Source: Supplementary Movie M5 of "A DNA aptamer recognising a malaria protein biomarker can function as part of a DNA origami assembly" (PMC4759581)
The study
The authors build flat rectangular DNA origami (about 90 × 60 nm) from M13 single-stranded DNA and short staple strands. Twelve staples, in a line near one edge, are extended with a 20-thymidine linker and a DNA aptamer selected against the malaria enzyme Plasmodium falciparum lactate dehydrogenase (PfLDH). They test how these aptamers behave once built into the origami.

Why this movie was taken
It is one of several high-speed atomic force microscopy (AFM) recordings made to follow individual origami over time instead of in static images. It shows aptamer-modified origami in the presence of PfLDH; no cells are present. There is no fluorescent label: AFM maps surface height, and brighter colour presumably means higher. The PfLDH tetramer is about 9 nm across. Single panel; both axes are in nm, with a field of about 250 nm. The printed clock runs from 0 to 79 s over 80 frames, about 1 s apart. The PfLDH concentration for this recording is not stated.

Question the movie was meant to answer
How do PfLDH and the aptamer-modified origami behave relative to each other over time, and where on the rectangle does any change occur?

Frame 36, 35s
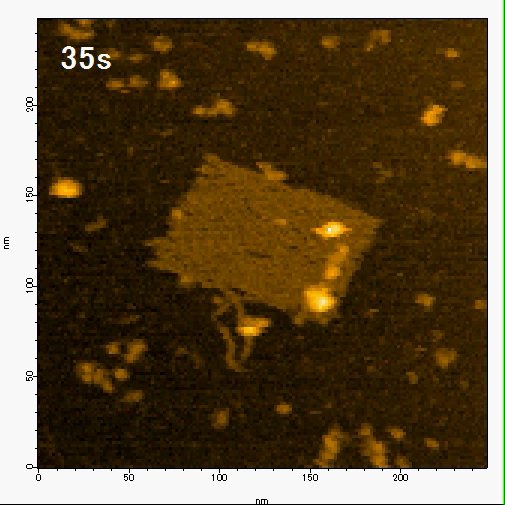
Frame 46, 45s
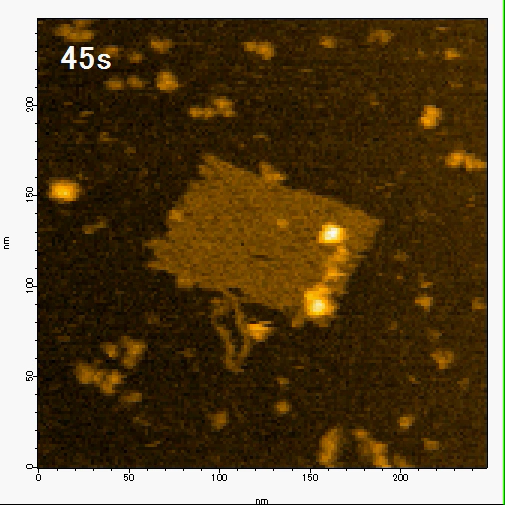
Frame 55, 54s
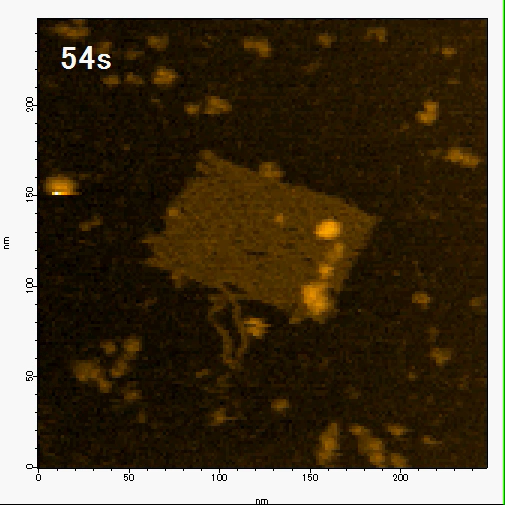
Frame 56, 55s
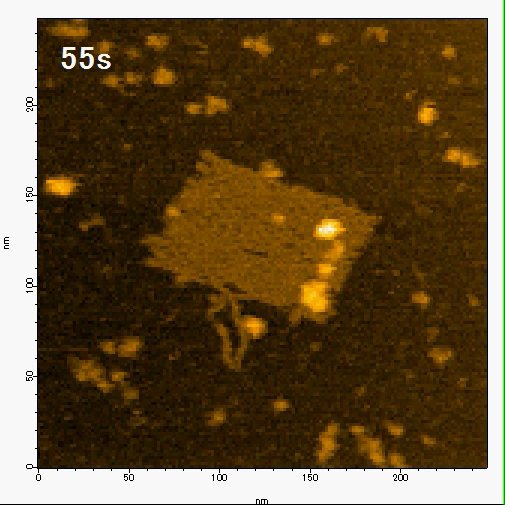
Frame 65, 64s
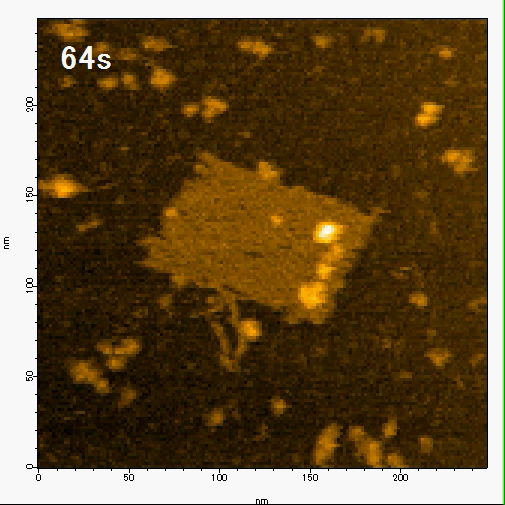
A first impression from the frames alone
An enzyme-height particle lands by the far end of the aptamer line and stays about 44 s. Seen: the site is bare at 34s. A flattened tall particle is there at 35s, and it is round and stays put to 79s. The much larger aptamer-free face gains no lasting tall particle. Inference: one or more aptamers captured a PfLDH from solution, caught during arrival. It is the only clear landing on the sheet, so chance or T20-mediated adhesion remains possible.

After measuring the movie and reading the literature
One particle lands on the aptamer row
In one recording a single tall particle, most likely the malaria enzyme, lands on the row of DNA aptamers and stays to the end, an event the source paper already shows in its Figure 6.

What cannot be tested comes first. Whether an aptamer, and not simply DNA or chance, holds this particle needs aptamer-free or T20-only origami imaged in the same way, and many landings. The movies contain neither, and the landing is 1 event on 1 origami; none of the 5 other movies shows another one in the frames viewed.

The observation itself is solid. The site is flat sheet in 35 of 35 frames and carries a tall particle in 45 of 45 frames from clock 35 s (0.95 ± 0.08 against 4.53 ± 0.25 sheet heights), while control sites stay near 1.0. The blob is wide and short in its first frame and round afterwards, with a centroid scatter of about half a nanometre. A step search found no comparable arrival elsewhere on the sheet, and the same search recovers 90 of 90 artificial landings, down to 0.3 of the real amplitude. 

Capture of PfLDH by the row is the best reading, at about 78%. Enzyme was added during this recording, and the particle resembles in height the one already bound. The first reader put it just past the ridge; the design has aptamers across the whole edge, so the site, 15 nm from the corner, is inside the array, though 4-8 nm further in than the ridge. The paper's static images give the specificity that this movie lacks: protein on 100 of 100 origami, along the aptamer edge, none with human LDH. 

Three measurements speak against overreading. A random landing would fall within 6-8 nm of the row line in 12-15% of cases. The aptamer-free loop carries a mobile particle in 49 of 80 frames, the last 38 in a row. Two tall particles on mica stay throughout frames 24-80 (all). Staying 44 s is therefore not proof of aptamer binding, and identity, attachment and number of aptamers are inferred.

The finding is not new. Figure 6 shows four frames of this movie with an arrow on this particle and a caption saying a second PfLDH binds at 35 s, and a 2018 review repeats it. One thing the caption omits is that the first particle falls from about 5.0 to 3.2 sheet heights, mostly in frames 47-58; a mica particle also fades then, and HS-AFM tips can remove protein from origami, so I make no claim about its cause.

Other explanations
(a) Chance, or adhesion to T20 or other DNA, about 15%. For: a random landing would fall within 6-8 nm of the row line in 12-15% of cases, or in the 21% masked neighbourhood of the row; the loop, with no designed aptamer, also holds a particle. Against: fixed position, empty open face, no binding of human LDH in static images. 
(b) A particle moved there by the tip, or released from mica and then held by the row, about 6%; it overlaps with the main reading because an aptamer could still do the holding. Not the loop particle: that is still on the loop in frame 36. 
(c) Aptamer or staple rearrangement without protein, about 1%: the signal is 4.5 against 2.2-2.6 for the ridge. 
(d) Splice, scan or display artefact, below 1%: 45 consecutive frames with unchanged controls.

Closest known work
Nearest: PMC4759581, the source (opened): the same event, same frames, same interpretation; nothing about the landing is left as new. PMC6315403, 2018 review (opened by passages): repeats the figure with the 35 s caption. PMC7496922 (opened by passages): HS-AFM of single streptavidins on biotinylated origami over minutes, with tip-driven loss; same type of assay, different ligand, many sites. PMC11475364 (opened by passages): dwell times and rebinding of streptavidin on origami linkers; different ligand, quantified. Other search results were not opened.

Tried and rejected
Rejected: splice, drift or display scaling as the cause of the step; a site outside the designed array; transfer of the loop particle, since both are seen in frame 36. Withdrawn from my first version: long dwell as evidence for aptamer binding, because mica and loop particles also stay long. Failed tests: phase correlation (replaced), automatic step search in M6 and M4 (unusable). Not possible: T20-only or aptamer-free control, landing statistics.

